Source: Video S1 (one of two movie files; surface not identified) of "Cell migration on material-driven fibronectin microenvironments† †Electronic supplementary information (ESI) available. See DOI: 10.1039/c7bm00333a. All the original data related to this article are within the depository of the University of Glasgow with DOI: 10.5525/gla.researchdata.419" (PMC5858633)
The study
The authors coat two chemically similar polymers, poly(ethyl acrylate) (PEA) and poly(methyl acrylate) (PMA), with human plasma fibronectin. The adsorbed protein forms a fibrillar network on PEA and globular aggregates on PMA. They compare how primary human dermal fibroblasts migrate and adhere on the two, and how the cells secrete and reorganise fibronectin.

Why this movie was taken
It belongs to the migration assay. Fibroblasts were seeded at 5000 cells per cm² on a fibronectin-coated coverslip and left 3 h to attach before filming. Nuclei were stained with Hoechst for automatic tracking, but the frames shown are greyscale phase contrast, single panel. Images were recorded every 10 min for 24 h, which fits the 145 frames. Neither the caption nor the frames say whether the surface is PEA or PMA; this is unsure. No clock or scale bar is visible.

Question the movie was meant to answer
How do fibroblasts move on this fibronectin-coated surface over 24 h, and does their speed change with time?

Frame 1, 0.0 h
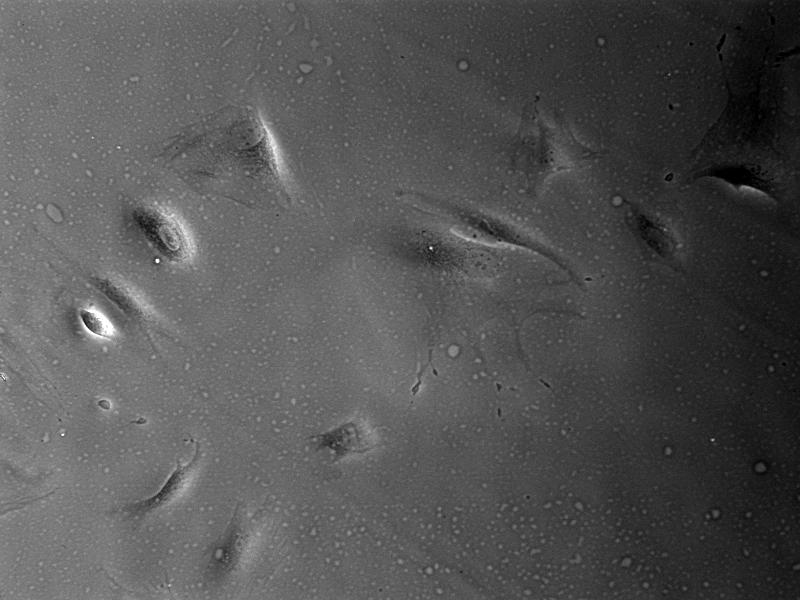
Primary human dermal fibroblasts are crawling, mostly as individuals, on a polymer coated with plasma fibronectin. In fibroblasts generally, integrins such as α5β1 grip fibronectin's RGD region and link it to actin: Arp2/3-driven polymerisation pushes a lamella forward, new adhesions anchor it, myosin II pulls the body along, and old adhesions must release at the rear. Speed therefore depends on how firmly cells grip, and the cells also alter that grip by pulling on the adsorbed fibronectin and secreting their own. The movie asks how this balance plays out over 24 h, on a surface (PEA or PMA) that is not identified.

After 3 h of attachment, most cells have adhered and flattened, but to different degrees. One small, phase-bright cell remains compact and thick, either spreading late or temporarily rounded. An oval neighbour is flatter, with its nucleus visible. Others are already polarised: spindle cells carry drawn-out processes, and a fan-shaped cell has a broad, thin, ridged sheet opposite a steep, smooth edge, probably lamella and contracted rear. Wide gaps leave most cells free to move without collisions, although a few overlap near the centre. The fibronectin itself is invisible here; the background specks are probably polymer texture. Direction and speed need later frames.

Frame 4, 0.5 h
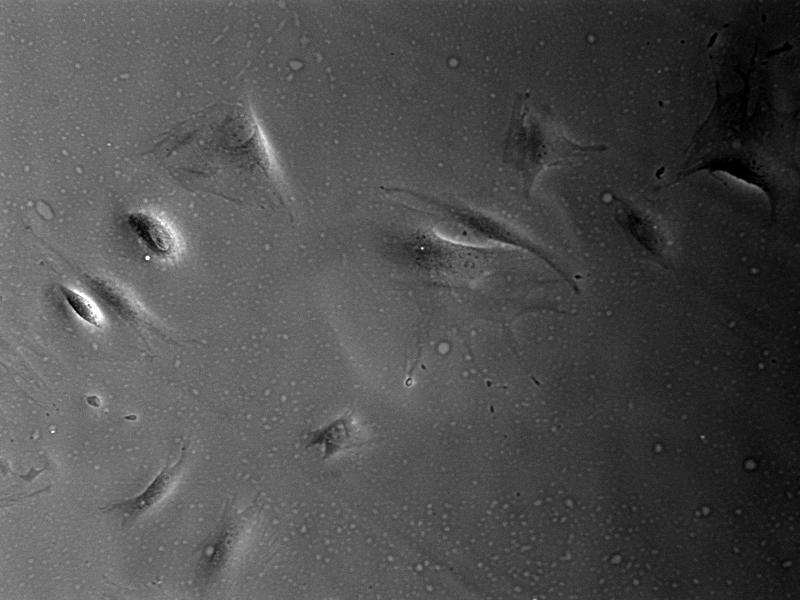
Most of the fibroblasts remodel their edges without yet moving their bodies: relative to the background texture, which corrects for a sideways drift of the whole field, the fan-shaped and oval cells barely travel. The fan's front and rear therefore remain untested.

The exception is the compact cell, which polarises and starts to crawl. Over half an hour it draws out into a pointed spindle, parallel to its flatter neighbour, and shifts roughly a third of its length along that side. It still stays thick and bright, so it has elongated without spreading fully. Its adhesions are probably few and quick to turn over, making its body easier to pull forward; the neighbour may also be guiding its alignment.

Elsewhere, the star-shaped cell lengthens a side process, and the large cell near the edge of the field extends one from the corner of its concave margin. In fibroblasts generally, such a margin bows inward as myosin II tension pulls between firm adhesions, so these well-spread cells may be gripping too firmly to advance quickly.

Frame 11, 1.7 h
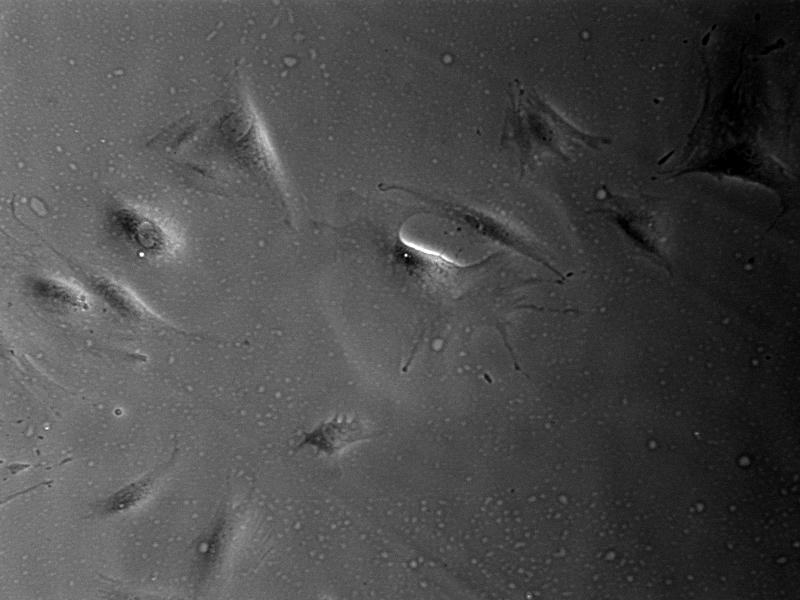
Spreading still dominates, but directed crawling begins. The compact cell flattens, losing its phase-bright halo between about 0.7 and 1.0 h while continuing along its axis. This supports late spreading and shows that flattening has not stopped it; its neighbour shifts the opposite way, so they separate. The oval cell also thins but barely travels. Below them, a spindle cell advances along its axis with a thinning tail still attached, probably because rear adhesions release slowly.

At the centre, the large flat cell appears to pull back from the overlying spindle cell, opening an oval gap behind a thick, bright margin. A speck riding on the cell moves away too, suggesting actomyosin contraction after local detachment, possibly contact-triggered; a lamella pushed out by the spindle cell could produce a similar outline.

The large cell at the field's edge partly fills its concave margin, weakening my earlier view that tension held it there. The fan still stays put, so its polarity remains untested.

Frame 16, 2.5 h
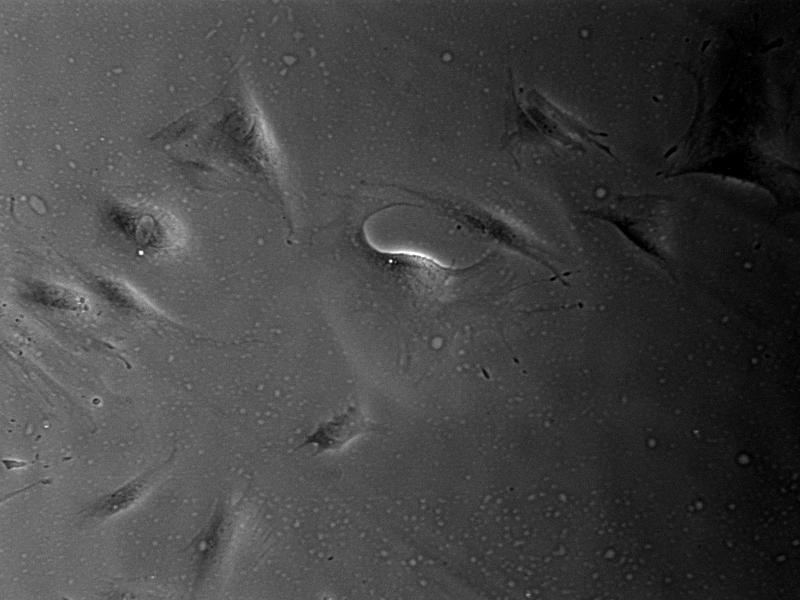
The large central fibroblast keeps shedding area on the side facing its spindle-shaped neighbour. The gap lengthens at one end by roughly 40%, while the speck riding on the cell drifts more slowly the same way. A margin that creeps over 50 minutes, rather than snapping back, suggests adhesions giving way one after another under actomyosin tension, which supports retraction over an advancing lamella. The spindle cell's body barely moves, but its process along the gap grows longer and thinner, possibly guided by the margin or stretched by it.

The star-shaped cell loses its radial symmetry: opposing arms withdraw and the body gathers into a narrow, parallel-ridged bundle, probably aligned stress fibres, giving it one long axis. Its spindle neighbour does the reverse, fanning into a triangle around a new side process.

Net travel remains small. The fan only lengthens its tail-like corner, and the formerly compact cell and the lower spindle nearly stall, so crawling so far is intermittent.

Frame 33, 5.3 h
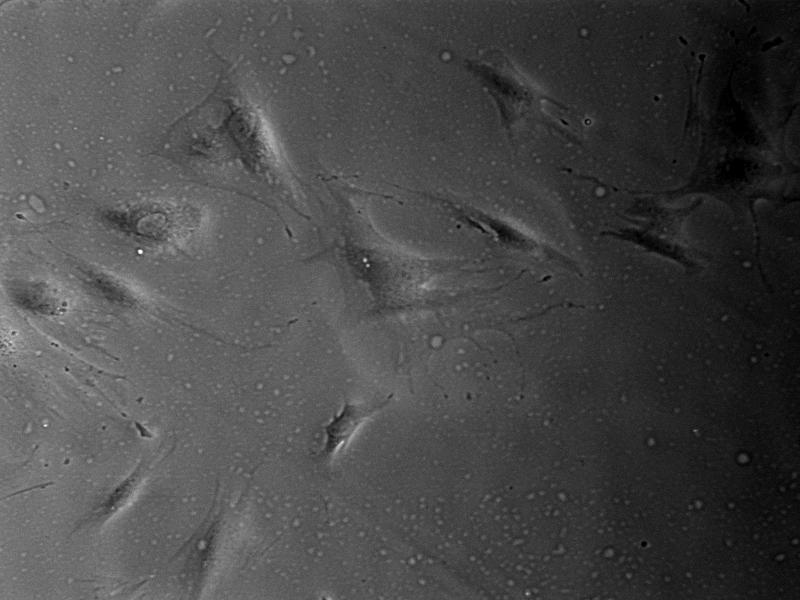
The large central fibroblast turns its local retraction into polarised movement. The gap widens steadily to about 4.3 h, then the thick bright margin fades into a smooth, thin concave arc. By 5.3 h the cell has a compact body with a process reaching toward the fan's tail, while thin, branching strands mark ground given up on the opposite side. The specks riding on it shift the same way. Actomyosin probably draws the body forward as far-side adhesions release, leaving retraction fibres where they hold longest.

The formerly star-shaped cell gives the clearest net travel so far: it moves along its new axis, dragging tapered tails, so its earlier loss of opposing arms probably set that polarity. The large cell at the field's edge withdraws its concave sheet late, leaving narrow arms still anchored, which again favours tension between adhesions.

The oval cell mainly elongates, and the fan and lower spindle remain nearly in place, so motility still differs sharply between cells on one coating.

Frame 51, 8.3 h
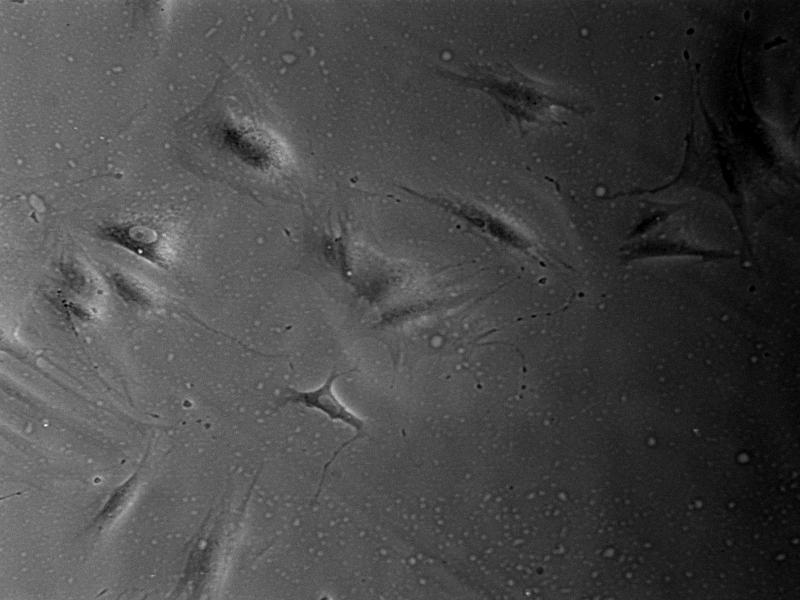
Migration remains a contest between protrusion and hold, and the small fibroblast below the large central cell shows it best. It stretches into a spindle until about 6.8 h, then its front splits, a new sideways arm grows, and by 8.3 h it is three-pronged with a kinked tail. Inward-curved margins suggest tension between separately anchored arms, so competing protrusions turn it without carrying its body far.

Near the oval cell, the formerly compact fibroblast, now flat and marked by dark granules, turns back and travels roughly a body width to lie against the spindle it parted from earlier. That spindle has a long process; its body shifts toward the process while the tip stays put, so the process may be helping to pull. The oval cell steepens one margin toward this pair, reaching a speck previously outside it.

The fan loses its steep edge as its body gathers around the nucleus with little travel, which weakens my reading of that edge as a migrating rear. The central cell's longest retraction fibre breaks into beads, probably membrane left on lasting adhesions.

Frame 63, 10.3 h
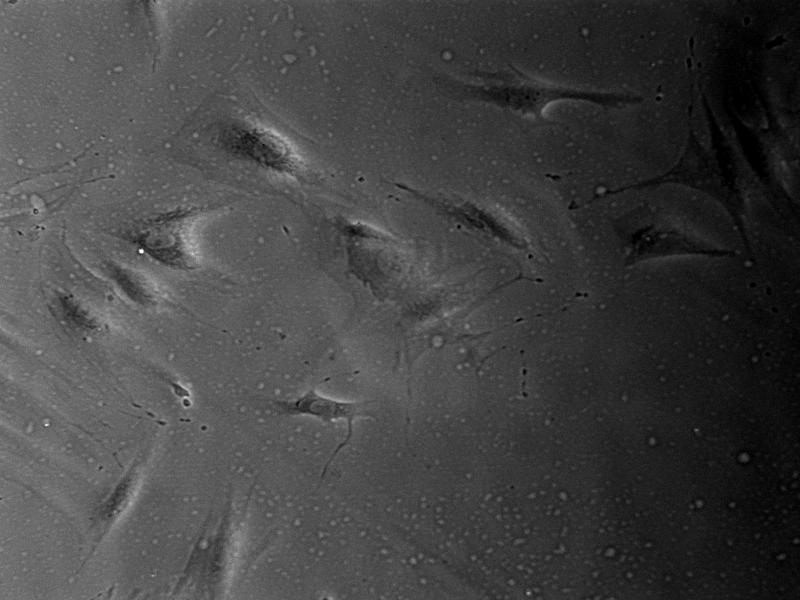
Several fibroblasts change polarity this time, again with little body travel. The spindle with the long process loses about half of it: from about 9.0 h the process thins and recedes toward the body, leaving dots where its tip had been, while a new thin, sharp-edged extension appears at the opposite end. The body did not follow the old process, so I was probably wrong that it was helping to pull; it may have been a tail or a failed protrusion. The granular neighbour compacts and slides along the spindle's side.

The oval cell's margin on the side facing the central cell bows inward between two lengthening corners from about 9.3 h, and its nucleus shifts about half its length that way. Probably the corners hold while myosin II tension curves the edge between them.

The small three-pronged cell loses its sideways arm by about 9.3 h, yet its kinked tail holds. The formerly star-shaped fibroblast, now isolated beyond the fan, gathers a frayed, many-fingered side into one thick process above a concave edge. That process lengthens by more than a nucleus length while the body stays in place.

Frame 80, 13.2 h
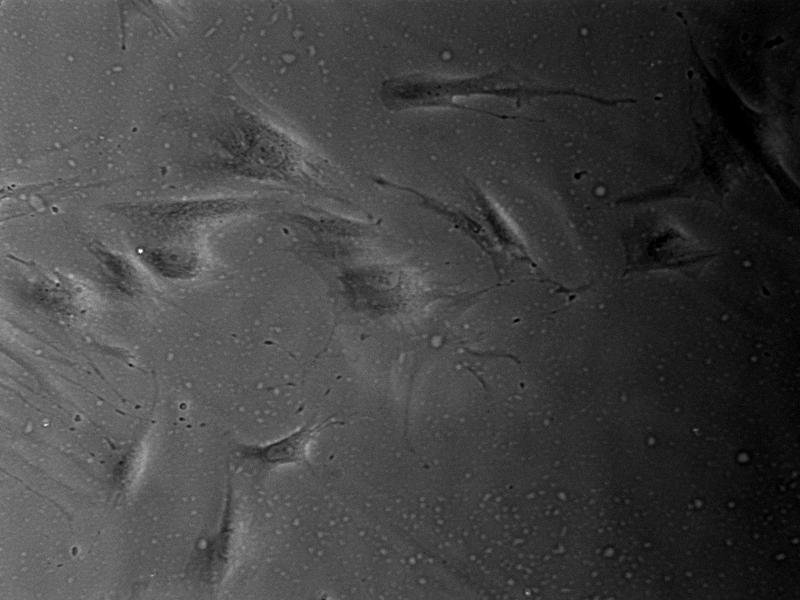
The formerly star-shaped fibroblast, isolated beyond the fan, commits to one direction and travels. Its body advances nearly half its earlier length, steadily, away from the long process, building a blunt, broad front by about 12.7 h. That process thins to a tail whose tip hardly moves, so the cell's latest extension has become its rear. A second trailing thread marks another slow-releasing rear site.

The small three-pronged cell supports the idea that a held rear limits travel. Its kinked tail fades between about 10.8 and 12.2 h, and most of its body travel follows, well over a nucleus length toward a neighbouring spindle. Probably losing the tail left one dominant axis.

The oval cell only reshapes: one corner becomes a long arm beneath the fan while the nucleus shifts into the opposite lobe, suggesting competing pulls. The central cell leaves a new strand behind its withdrawing margin from about 11.3 h, while the fan remains nearly in place.

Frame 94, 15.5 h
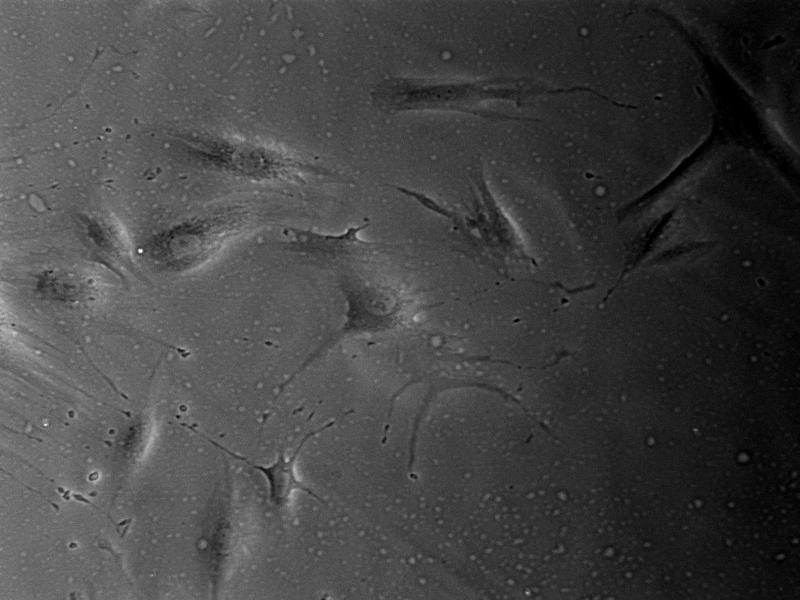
Withdrawal of side margins reshapes several fibroblasts, and one starts to travel. The spindle beside the oval cell, which earlier lost its long process, moves more than a nucleus length past the oval cell's end toward the fan, away from where that process lay. The cell had put out a new extension on this side, so swapping poles probably set its direction.

The oval cell settles its competing pulls: until about 14.3 h its concave edge still divides two lobes, then that edge fills in, the far end of its long arm withdraws, and by 15.5 h the nucleus sits mid-body on one tapered axis. The fan narrows into a spindle too, its nucleus shifting only slightly.

The central cell gathers around its nucleus, drawing a dark tail from its withdrawing side, while its outlying arms sharpen around a concave arc, again consistent with tension between lasting adhesions. The large cell at the field's edge reduces a sheet to one arm.

The small cell's single axis was brief: it is star-shaped by 14.0 h, then lengthens opposing processes while its body moves about a nucleus length. The isolated fibroblast slows sharply; its front creeps while its tail tip holds.

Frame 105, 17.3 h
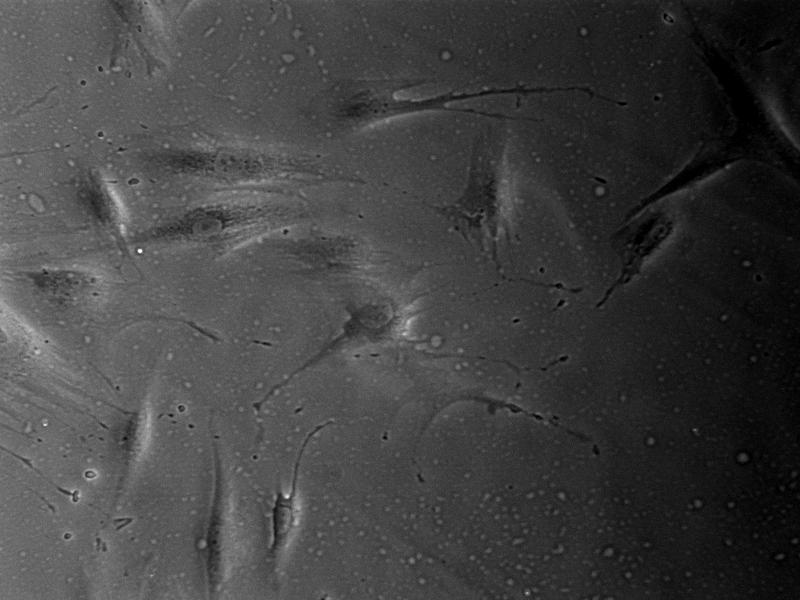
Rear-anchored crawling resumes: the isolated fibroblast, which nearly stopped, starts a second run after about 16.2 h. Its blunt front advances more than a nucleus length while both trailing threads still end close to where they were, and the sheet between them thins into a bright-edged gap. The stretched rear probably stores tension without yet releasing.

The spindle that passed the oval cell's end keeps going, by about another nucleus length, and now lies at the end of the fan, trailing a thin forked tail.

The small cell again simplifies by losing arms. Its long side arm loses most of its length within ten minutes, at about 16.3 h, leaving dots, and is gone by 17.0 h; so sudden a loss suggests a loaded tip giving way. The compact body slides away from the one long process that remains, so that process now behaves as a tail.

The central cell keeps gathering around its nucleus, its trailing side narrowing to a tail with a dark tip, and its outlying arc thins and beads. The oval cell's nucleus shifts about a nucleus length along its axis. Another fibroblast enters from outside the field, advancing a serrated front.

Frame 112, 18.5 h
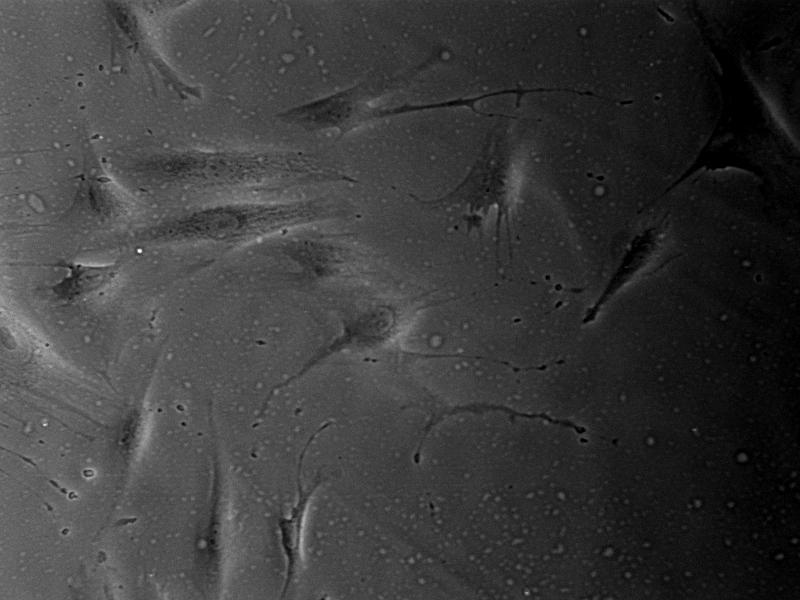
Crawling and re-polarisation proceed side by side. The isolated fibroblast advances its front more than a nucleus length, mostly before about 18.0 h, while its main tail tip holds. The second thread is now joined to that tail instead of the body, so the rear has partly consolidated without releasing. As the advance slows, the front narrows to a point and a new side process grows obliquely rearward, probably competing with it.

The small cell sprouts an arm beside its long process and lengthens its opposite pole, while its body creeps on by less than a nucleus length, still away from that process.

The spindle that once overlay the central cell, now star-like, loses its beaded thread by about 18.0 h, leaving dots and parallel fingers that are probably retraction fibres. Near the oval cell, the compact spindle that had travelled to the end of the fan flattens and spreads, while the flat granular cell contracts behind a sharp, bright margin, so spreading is still reversible this late.

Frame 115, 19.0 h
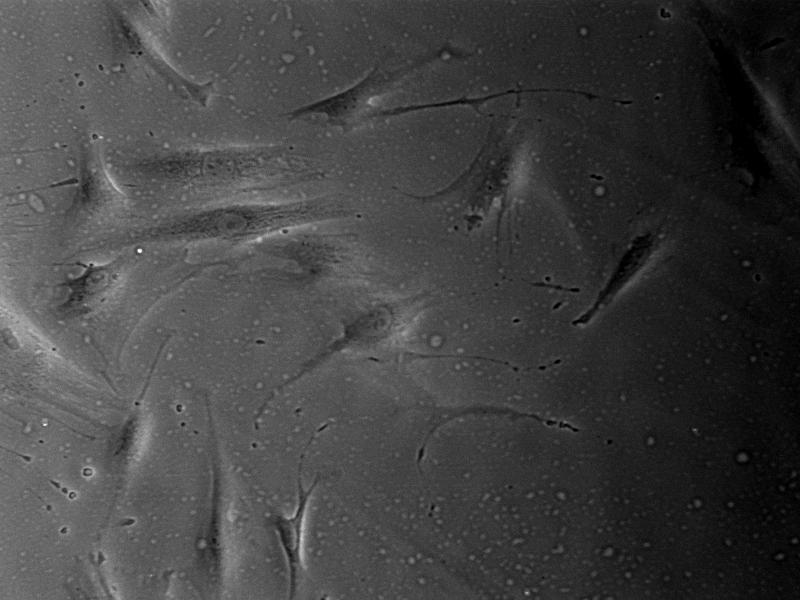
Adhesion release drives most of the change, and it comes in bursts. A large fibroblast at the dimmer edge of the field still holds a thick arm and concave sheet at 18.7 h. Only a faint line remains by 18.8 h, and by 19.0 h the cell has a nearly straight side. Loss this quick suggests that a few loaded adhesions gave way and stored tension pulled the arm in.

Below the oval cell, a wispy pointed edge gives way to a smooth concave arc, probably a thin sheet pulled taut between remaining anchors after one let go. The neighbour that had contracted behind a bright margin flattens again and nearly closes that gap, so its contraction lasted less than an hour or so.

The isolated fibroblast's run stalls: its pointed front barely moves, while the oblique side process broadens and lengthens and the tail tip holds, supporting competing protrusions. The small cell's long process thins to a thread without its tip moving or the body advancing, as a stretched, slowly releasing tail would.

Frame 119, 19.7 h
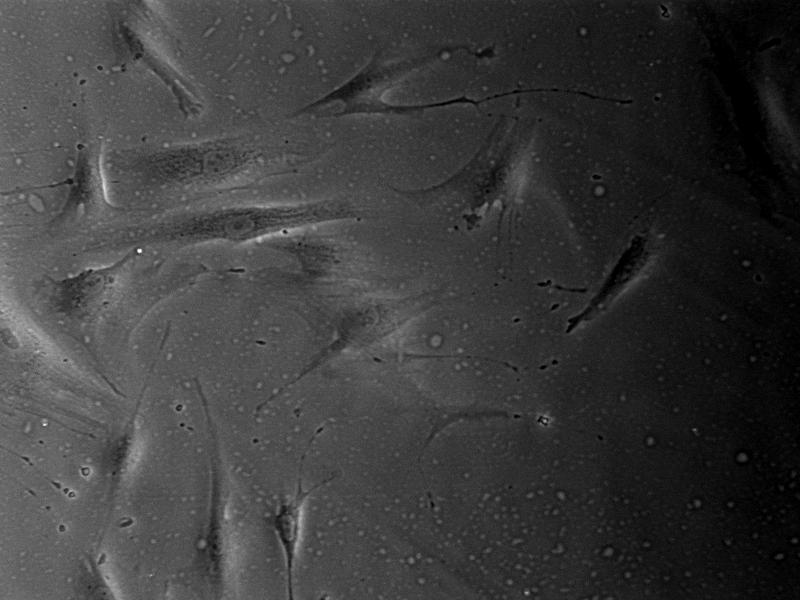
Protrusion and withdrawal continue side by side, with little net travel. The clearest gain is in the compact, scalloped cell beside the oval fibroblast: it spreads toward that neighbour, and between 19.2 and 19.3 h a smooth margin replaces its notched edge. By 19.7 h it covers ground as far as a fixed bright speck. A lamella probably pushed out and anchored there, so spreading remains possible late in the movie.

The isolated fibroblast puts more into its side process, which lengthens and gains a dark, thickened tip while a notch deepens between it and the tail. The tail thins and beads, yet its tip still holds and the front barely moves, so competition between poles again costs it travel.

In the central cell's outlying region, the beaded end shortens steadily and gathers into a refractile clump, suggesting gradual release and recoil rather than a snap. The small cell gathers its body around a thinning lower process while its side arm lengthens.

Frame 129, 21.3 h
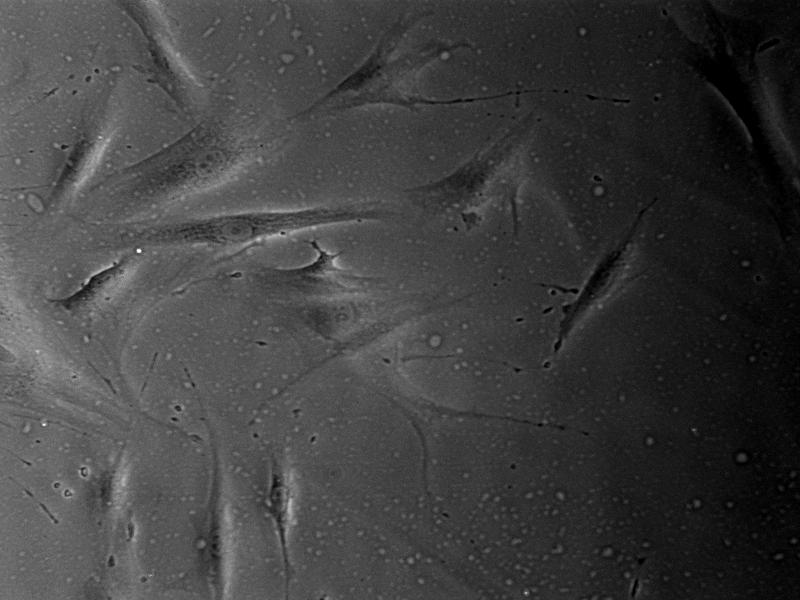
Contact and contraction dominate now. A fibroblast entering from outside the field advances its brush-like front until it meets the fan-shaped cell at about 20.5 h. The fan tilts its long axis toward it while its nucleus barely travels. Tilting starts at about 20.2 h, before clear overlap, so contact may reinforce the turn but probably didn't start it.

The compact cell beside the oval fibroblast undoes its recent spreading: after 20.2 h it gathers into a bright-edged rod, one tip still near the bright speck. A lobe between the oval and central cells also draws into a sharp concave arc, probably myosin II tension between surviving adhesions.

The central cell's outlying clump flattens and its arm re-extends along nearly the same line, so the release and recoil I described was not final. The small cell again loses its upper arms and its body moves about a nucleus length or more away from its lower process. The isolated fibroblast broadens its side process into a two-pronged sheet, while its tail tip holds.

